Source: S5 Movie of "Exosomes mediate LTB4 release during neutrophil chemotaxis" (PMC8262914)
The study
The authors use primary human blood neutrophils and the neutrophil-like line PLB-985 to ask how the lipid attractant leukotriene B4 (LTB4) leaves cells and whether secreted vesicles (exosomes) play a part in signalling between migrating neutrophils.

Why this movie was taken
It is a test of the activity of purified exosomes on neutrophils in the EZ-Taxiscan microfluidic chemotaxis chamber. Four panels, labelled in the frames: fMLP 10 nM, a primary chemoattractant (top left); LTB4 100 nM (top right); exosomes (bottom left); buffer control (bottom right). According to the matching figure, the exosomes came from PLB-985 cells expressing mCherry-tagged 5-lipoxygenase, an LTB4-synthesising enzyme. The panel label gives 25 µg/ml exosomes but the caption gives 100 µg/ml, so the dose is unsure. Images are greyscale, with no fluorescent marker described. In the first frame the cells lie along the top edge of each panel. The side of the attractant source is not stated. One image every 15 s for 60 min; no printed clock or scale bar.

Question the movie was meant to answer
Do neutrophils migrate in response to exosomes, and how does their movement compare with that towards fMLP, LTB4 or buffer?

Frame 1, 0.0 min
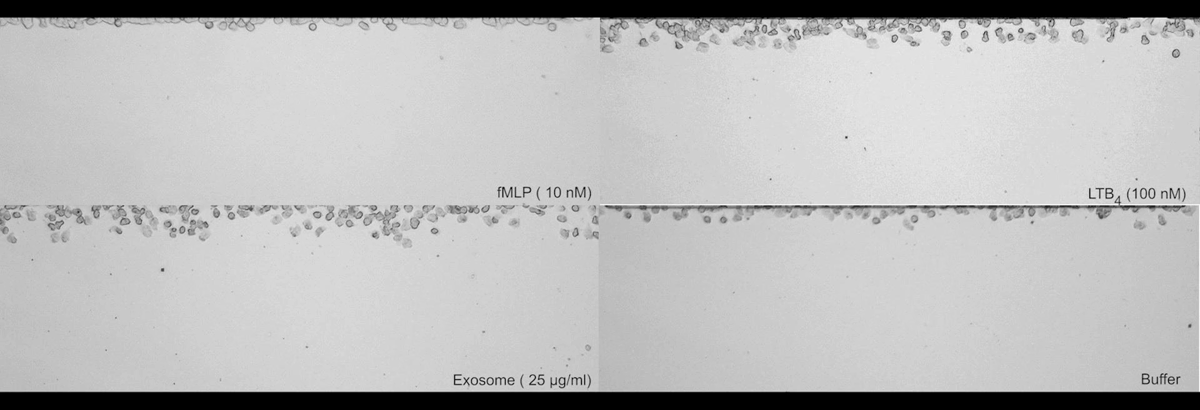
Neutrophils here are waiting at the start of a migration channel, where they will be asked whether purified exosomes can guide them as fMLP or LTB4 does. From other work, fMLP acts through formyl peptide receptors and LTB4 through BLT1. Both are Gi-coupled, and their signalling drives Rac- and Arp2/3-dependent actin growth at the front while RhoA and myosin II contract the rear. Neutrophils stimulated with fMLP also make LTB4 through 5-lipoxygenase, relaying the signal to neighbours. The exosomes tested may carry that signal in packaged form; buffer shows what cells do without added attractant.

The cells are still gathered along one side in all four chambers, with the channel beyond almost empty, so directed migration cannot yet be judged. They are not all at rest, though: in the exosome chamber, compact, dark-outlined cells lie among pale, flattened ones, some of them foremost, which are probably spreading thin actin-rich lamellae on the substrate. That could reflect adhesion or early activation as easily as exosome sensing.

The starting lines also differ. The exosome and LTB4 populations already reach about two cell lengths in, while buffer and fMLP cells barely emerge, so responses should be judged by subsequent advance. In this kind of chamber the attractant is placed at the opposite end of a shallow 260 µm channel [PMC5374612], so crossing the channel means moving towards it.

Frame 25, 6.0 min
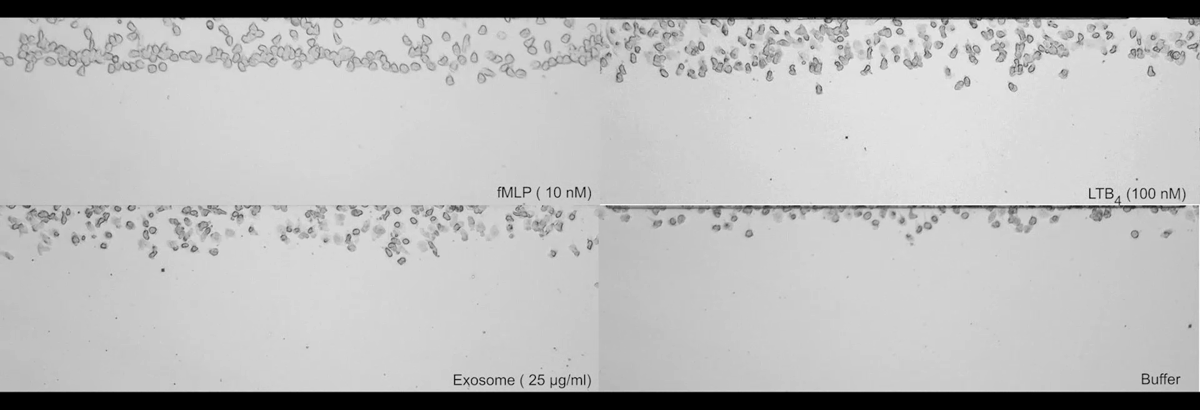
The neutrophils have begun directed migration most clearly towards fMLP: almost hidden at the start, they pour out within minutes and advance about four to five cell lengths as a crowded band, many touching side by side. Such synchrony suggests that most cells polarised at once, with Gi signalling building actin-rich fronts facing the channel. LTB4 relay or integrin-mediated contact could help hold the band together, but simultaneous release from the starting line would look similar.

The LTB4 cells also advance, but more loosely, with scouts well ahead of a dispersed population, as expected if cells sense the gradient individually.

Exosome-exposed cells move forward only modestly, perhaps two cell lengths. They are active, changing between compact, elongated and pale flattened shapes, and thinning out from the crowded edge. That still exceeds buffer, where most cells stay near the edge and only a few drift inward. Random motility from a dense starting population could explain part of the exosome spread, so guidance is not yet established.

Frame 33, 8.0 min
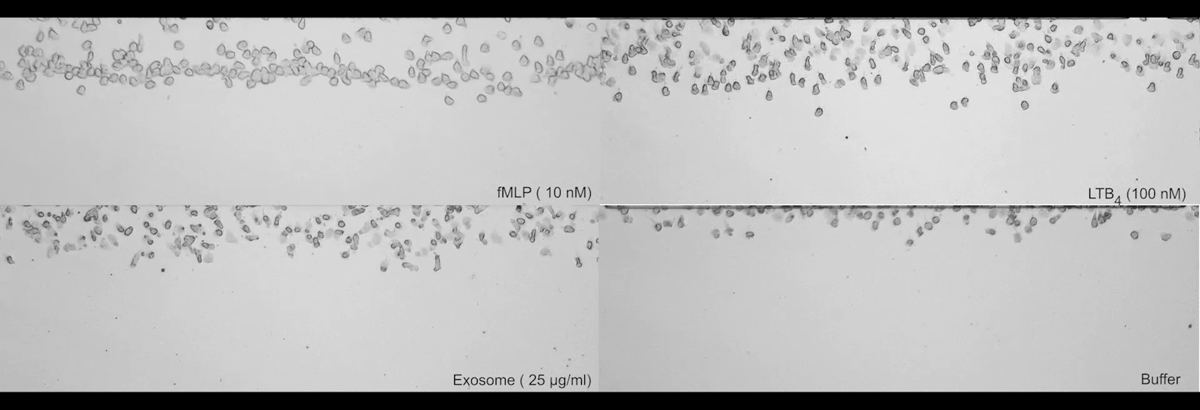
Neutrophils keep advancing in all three stimulated chambers while buffer cells barely move, so their responses are separating. Towards LTB4, the scouts and the front of the crowd gain one and a half to two cell lengths and stay dispersed, as if each cell reads the gradient and renews its own actin-rich front; cells nearer the start gain far less. The linked fMLP band gains a little over one, but its few free leading cells match the LTB4 scouts. Band members still touch and jostle, so crowding or adhesion may slow them slightly, or relayed LTB4 may hold them together; contact alone cannot distinguish these.

Exosome-exposed cells push their front forward by less than one cell length, while individuals repeatedly switch between compact, elongated and thinly spread forms, probably cycles of actin-driven protrusion and myosin-driven retraction. The leading buffer cells gain half a length at most, which weakens unstimulated random motility as the explanation for the exosome spread. Exosomes could still be raising motility without giving direction (chemokinesis), and crowding at the starting edge would turn that into net forward spread.

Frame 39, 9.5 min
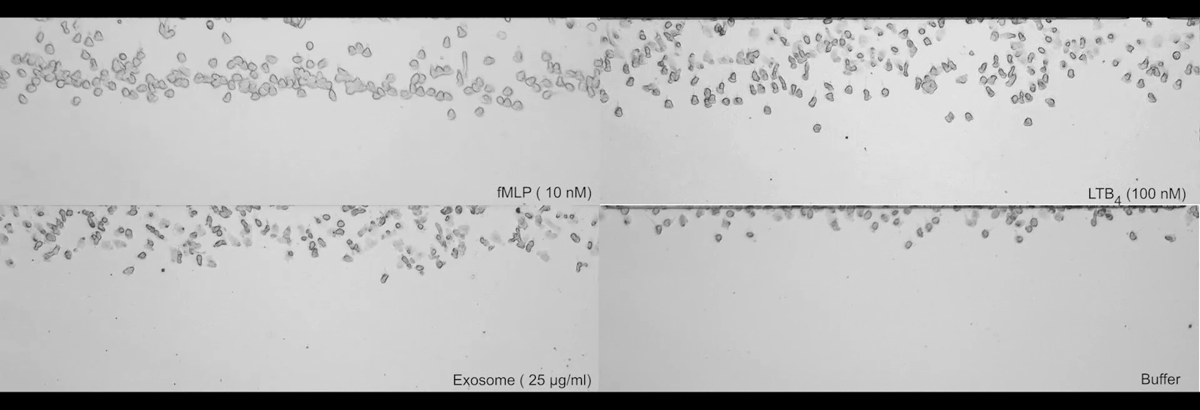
The neutrophils moving towards fMLP are still travelling as a cohesive band, but it is beginning to break up. The band gains about one cell length and gaps open between its clumps. At its front, one cell stretches into a teardrop with its narrow end still joined to a clump. An actin-driven front is probably pulling against an adhesive rear or a neighbour's grip, a sign that contact helps hold the band together, though it does not exclude LTB4 relay.

Towards LTB4, the scouts gain slightly more than one cell length and the looser population follows, keeping its spacing, so the gradient is still being read at the front.

Exosome-exposed cells remain active but gain less: most leading cells move under one cell length, with one pushing further ahead, while pale spread forms persist among compact ones. Buffer cells barely move. The exosomes therefore appear to sustain motility, but such uneven progress still fits either weak guidance or chemokinesis from a crowded edge.

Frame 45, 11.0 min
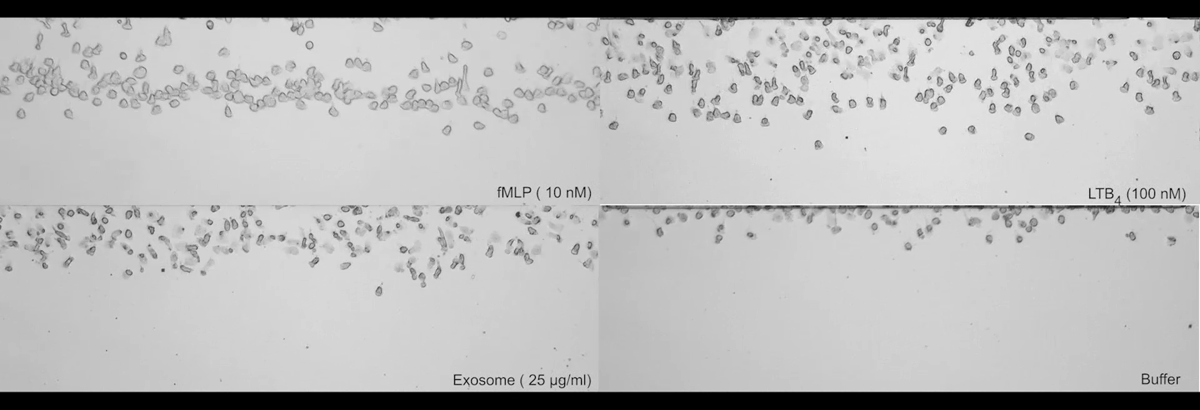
The neutrophils moving towards fMLP now split into a front row and a lagging group. The band gains about one cell length, but gaps widen behind its leading row, whose cells still touch side by side like beads. A lone cell ahead of the row elongates, keeps its narrow end towards the band, and gains more ground than its neighbours, as if a free cell outpaces ones held by contact. That mildly favours adhesion or crowding as the brake, though a steeper signal at the front would also fit.

LTB4 scouts match or slightly exceed this pace while staying well separated, so steady advance does not need contact.

The foremost exosome-exposed cell pushes on in small, regular steps by about one cell length, and a nearby cluster follows, while other front cells barely gain. Such persistence suggests stable polarity in some cells, but singling out the foremost favours persistent ones, so chemokinesis remains possible. Buffer cells hardly move, so the motility still depends on the stimulus.

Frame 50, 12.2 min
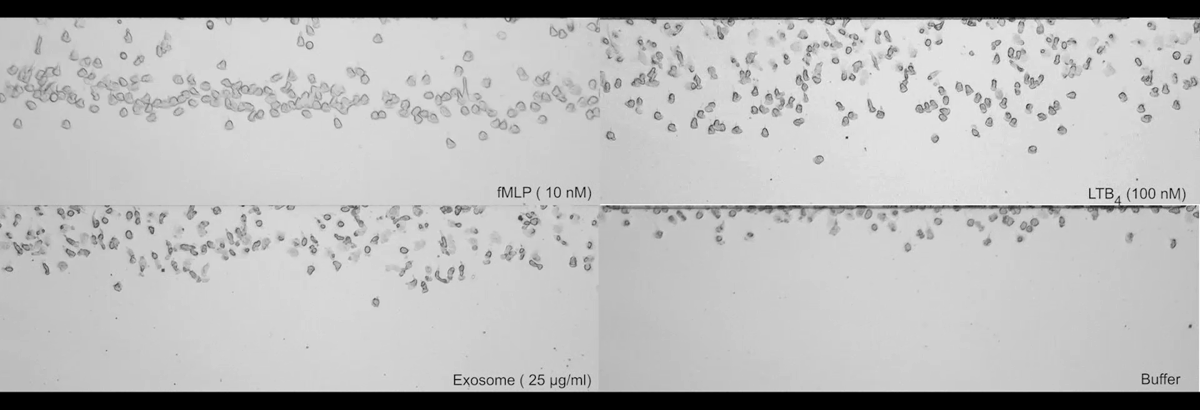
The neutrophils moving towards fMLP keep shedding leaders. Two teardrop-shaped cells, free of their neighbours and trailing narrow rears, gain about one cell length, whereas the linked row behind gains slightly less and begins to separate at places. One isolated straggler well behind the band also keeps pace with the leaders. That argues somewhat against a steeper signal at the front and for contact or crowding as the brake, although other stragglers move no faster than the row.

LTB4 scouts advance one cell length or a little more and stay well separated, consistent with individual gradient sensing.

Among the exosome-exposed cells, the foremost gains about one cell length, and another now stands clear of the crowd, so forward persistence is no longer confined to one individual. Most others reshape more than they advance, probably protruding and retracting without stable polarity. Buffer cells remain nearly still, so exosomes clearly accompany greater motility, but chemokinesis still competes with weak guidance.

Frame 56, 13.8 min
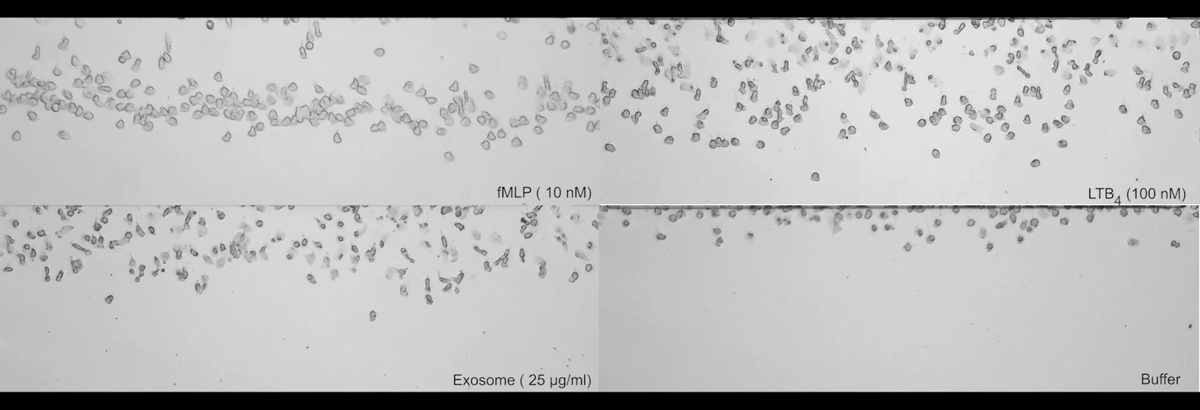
The neutrophils moving towards fMLP advance about one cell length, but linked and free cells now travel at similar rates. Teardrop-shaped leaders keep their broad ends forward and trail thin rears, while a touching pair pulls out of the row and slightly closes on the leader ahead. Some linked stretches match the leaders and others lag. That weakens my earlier view of contact as the brake; uneven adhesion or crowding, or differences in polarity between cells, may matter more.

LTB4 scouts gain roughly one to one and a half cell lengths, still widely spaced.

The foremost exosome-exposed cells now step forward at close to that pace, and several others at the front gain about one cell length, leaving the crowd looser. Such shared forward persistence favours weak guidance somewhat more. Behind them, however, many cells flatten into pale forms and stay clustered, probably protruding without net travel, so chemokinesis is not excluded. Buffer cells remain almost still.

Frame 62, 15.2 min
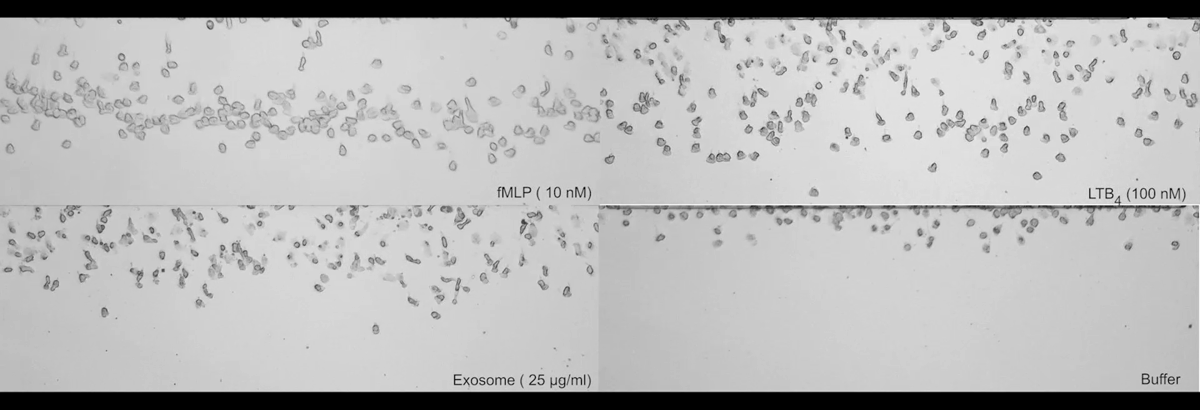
The exosome-exposed neutrophils now separate more clearly into persistent movers and stationary but active cells. The foremost cell and two or three others near the front gain about one cell length in small, steady steps, close to the fMLP leaders' rate, suggesting that they keep a stable front. Farther back, two compact, rounded cells and a cell with a long thin tail hardly move, while a mixed clump of pale and dark cells loosens into an oblique string and edges forward. Adhesion or weak polarity probably limits these cells. Several independent leaders favour guidance modestly, but stationary neighbours in the same chamber show that the response is uneven, and chemokinesis remains possible.

Towards fMLP, the band gains about one cell length and stretches into bead-like chains. A touching pair advances as far as the free leader, which rounds up from its teardrop shape without stopping, further weakening contact as the brake. LTB4 scouts still gain slightly more, while buffer cells only creep.

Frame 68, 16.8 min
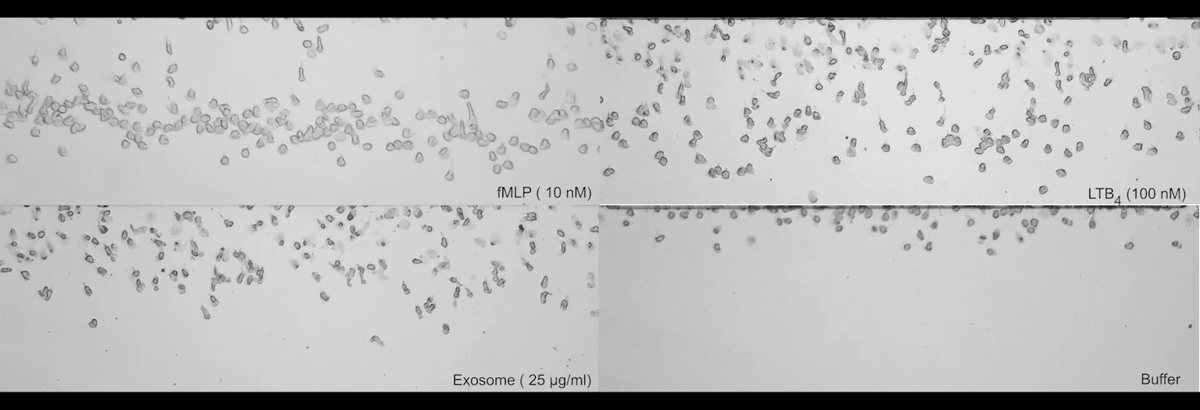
The neutrophils migrating towards LTB4 gather into compact groups without losing speed. In mid-channel, a loose chain of about five cells draws into a tight clump that still gains a little over one cell length, matching the lone scout ahead. Contact is therefore no brake here, and my earlier emphasis on well-separated LTB4 cells overlooked these groups. Adhesion, converging paths or relayed signal could each explain the clumping.

Behind them, several cells trail thin threads, probably membrane left attached as myosin retracts the rear. One very elongated cell hardly advances, perhaps because its rear cannot detach. The foremost scout slows and pales near the far border, by flattening or leaving focus.

The fMLP band and its leaders gain about one cell length. Several exosome-exposed front cells match this, though one goes obliquely and the foremost broadens sideways as it advances, so steering looks imperfect and chemokinesis remains possible. Buffer cells reshape, and some trail threads. Each creeps half a cell length at most, but the foremost has edged more than one length inward since about 10 minutes, so unstimulated cells can polarise and advance, only far more slowly.

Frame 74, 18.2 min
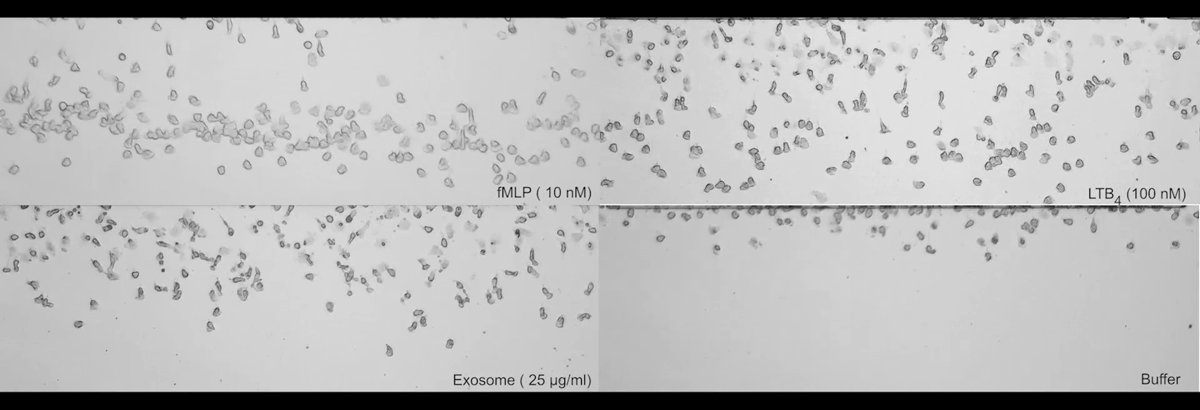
The neutrophils migrating towards LTB4 keep advancing as their compact mid-channel clump unravels into an oblique string of beads. The string still gains slightly over one cell length, about as much as free cells nearby. Such contacts are therefore temporary and easily rearranged, which argues against firm adhesion and leaves converging paths or relayed signal as possible causes. In the neighbouring clump, some cells flatten and pale, probably spreading lamellae. The palest scout near the far border now hardly advances.

The exosome-exposed cells show both steering and wandering. The foremost, broadened sideways earlier, first travels obliquely, then becomes more compact and heads forward, as if correcting its front. Several others near the front gain a little over one cell length. Yet one isolated leader drifts mostly sideways, so polarity can persist without alignment. The shared forward bias favours weak guidance, but density-driven spread remains possible.

The fMLP band and leaders gain about one cell length. Buffer cells bend and keep their thin rear threads, with half a cell length of progress at most.

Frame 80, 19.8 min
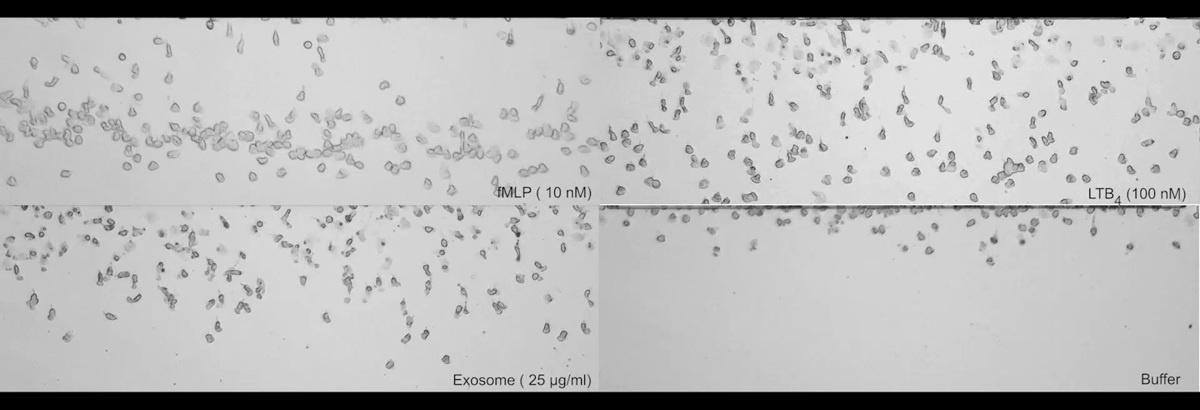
The neutrophils migrating towards LTB4 regroup again: the oblique string shortens into a clump around one broad, irregular cell, probably spreading a lamella among its neighbours, yet its leading end gains about one and a half cell lengths, like nearby free cells. Repeated gathering and loosening supports reversible contact, with relay or converging paths still possible causes. Behind them, thread-trailing cells gain less, and the long cell that barely advanced extends a narrow process forward while its body stays put. It can still protrude, so failed rear release remains a plausible limit.

The two foremost exosome-exposed cells each gain more than one cell length, mostly straight ahead, matching the fMLP and LTB4 fronts. Another leader still slants sideways, and a crowd lingers near the start, whereas few cells remain visible behind the fMLP band. The exosomes thus seem to move a responsive fraction at full speed. Leaders already clear of the crowd keep their heading, which favours guidance over density-driven spread, though persistent chemokinesis could do this. Buffer cells gain half a length at most.

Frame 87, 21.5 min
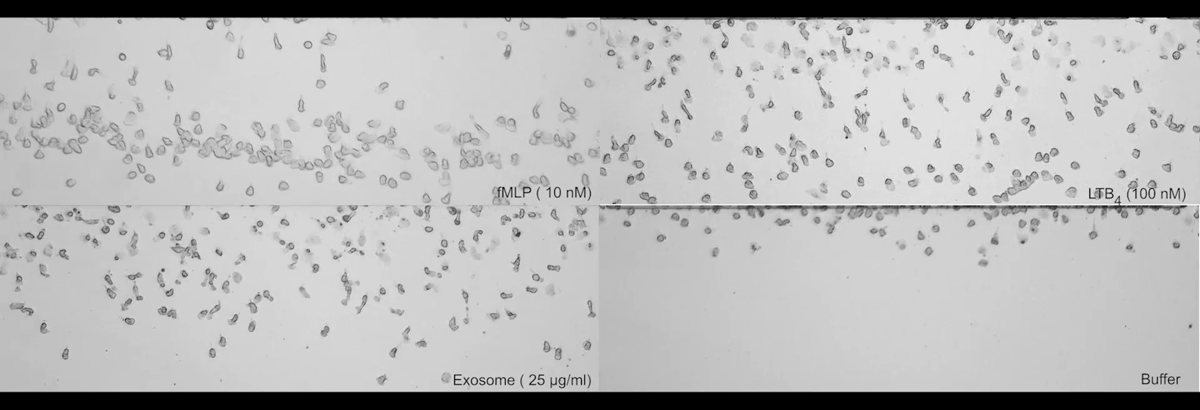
The exosome-exposed neutrophils now show shared forward movement among cells well clear of each other. The foremost leaders and at least five others spread across the channel each gain roughly one to one and a half cell lengths, mostly straight ahead, at least matching the fMLP front. Such parallel headings in uncrowded cells fit shallow guidance better than random chemokinesis, though a crowd still reshapes near the start. One leader pales as it advances, probably flattening or leaving focus.

Towards LTB4, the clump around the broad cell stretches into an oblique chain. Its leading end gains about two cell lengths, like free cells nearby, while its rear barely shifts and neighbours join there. Farther back, another string folds into a clump and gains only about one, so contact may sometimes slow cells; calling it "no brake" was too broad.

The fMLP band gains about one cell length and loosens. Buffer cells stay nearly still: one remains stretched from its thin rear thread, and the foremost drifts sideways.

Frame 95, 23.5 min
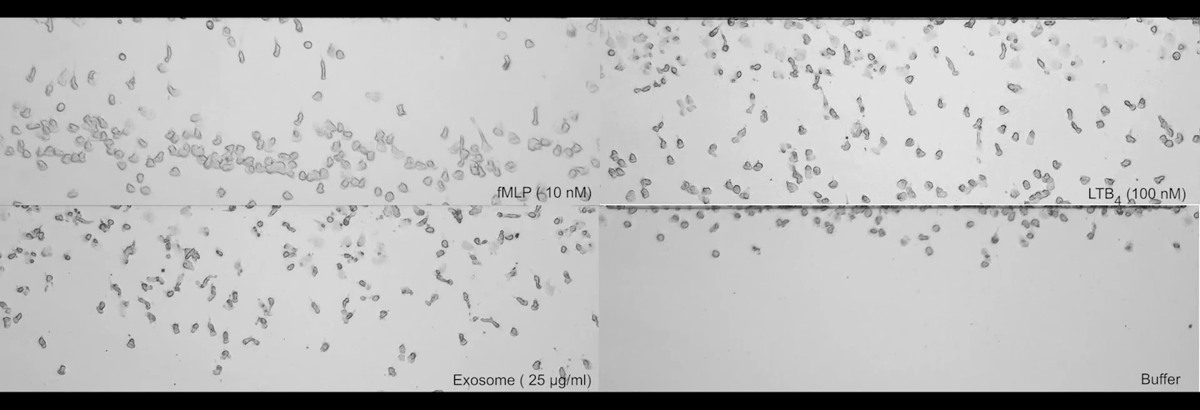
The LTB4 chain now moves forward as a unit. Its front cells leave the view one by one, while its dark rear end, which had barely shifted, gains about two cell lengths, slightly more than nearby free cells. The rear heads mostly straight ahead rather than along the chain's slant, so these cells probably follow the imposed gradient more than the neighbour in front; this weakens head-to-tail relay as the explanation. A pale, spread cell and newcomers still attach behind. Elsewhere, a thin, stretched cell stays in place, probably held by its rear adhesions.

The two foremost exosome-exposed cells cross the far border, the first to complete the passage, so the exosome preparation can carry a neutrophil across the whole channel. Several others gain about one to one and a half cell lengths, well separated and mostly straight ahead, while the crowd behind them still reshapes. This continued forward bias supports guidance without excluding persistent chemokinesis.

The fMLP band gains one cell length at most and keeps loosening. In buffer, a thread-bearing cell elongates and its body slips slightly back towards the start, consistent with tension on an unreleased tether; the foremost cell stays put.

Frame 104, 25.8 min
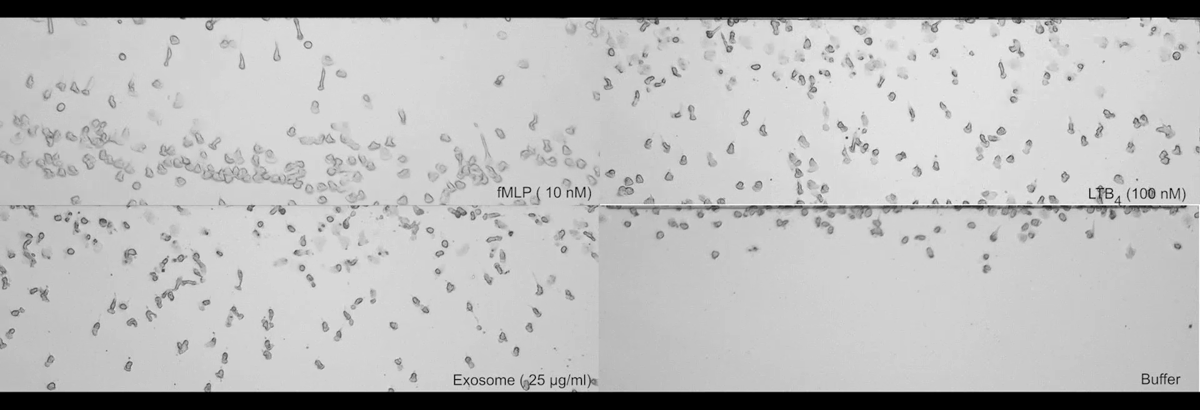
The exosome-exposed neutrophils now form multicellular strings while more of their leaders reach the far border. A mixed clump opens up, and its cells and nearby neighbours join into a bent, oblique chain of elongated cells touching end to end. Locally released LTB4 or cells carrying exosomes could draw followers like this, but adhesion or converging paths could do the same. Beside the chain, one round cell stays exactly where it was, so responsiveness remains uneven.

Well-separated leaders gain about one and a half cell lengths, mostly straight ahead. Over the past quarter-hour, moving exosome cells in mid-channel have headed back towards the start in only about 3% of their steps, and those that turned sideways swung forward again. Unguided cells with similar speed and persistence, spreading from one edge, would be expected to turn back in roughly a quarter of their steps, so guidance now fits clearly better than chemokinesis.

Towards fMLP, the linked row gains only about one cell length, so the exosome leaders now outpace it. Its cells settle into a tighter beaded front, against the steady loosening I described earlier.

LTB4 cells keep arriving at the border, and new loose groups form in mid-channel. Buffer cells hold their places, so sustained advance still needs a stimulus.

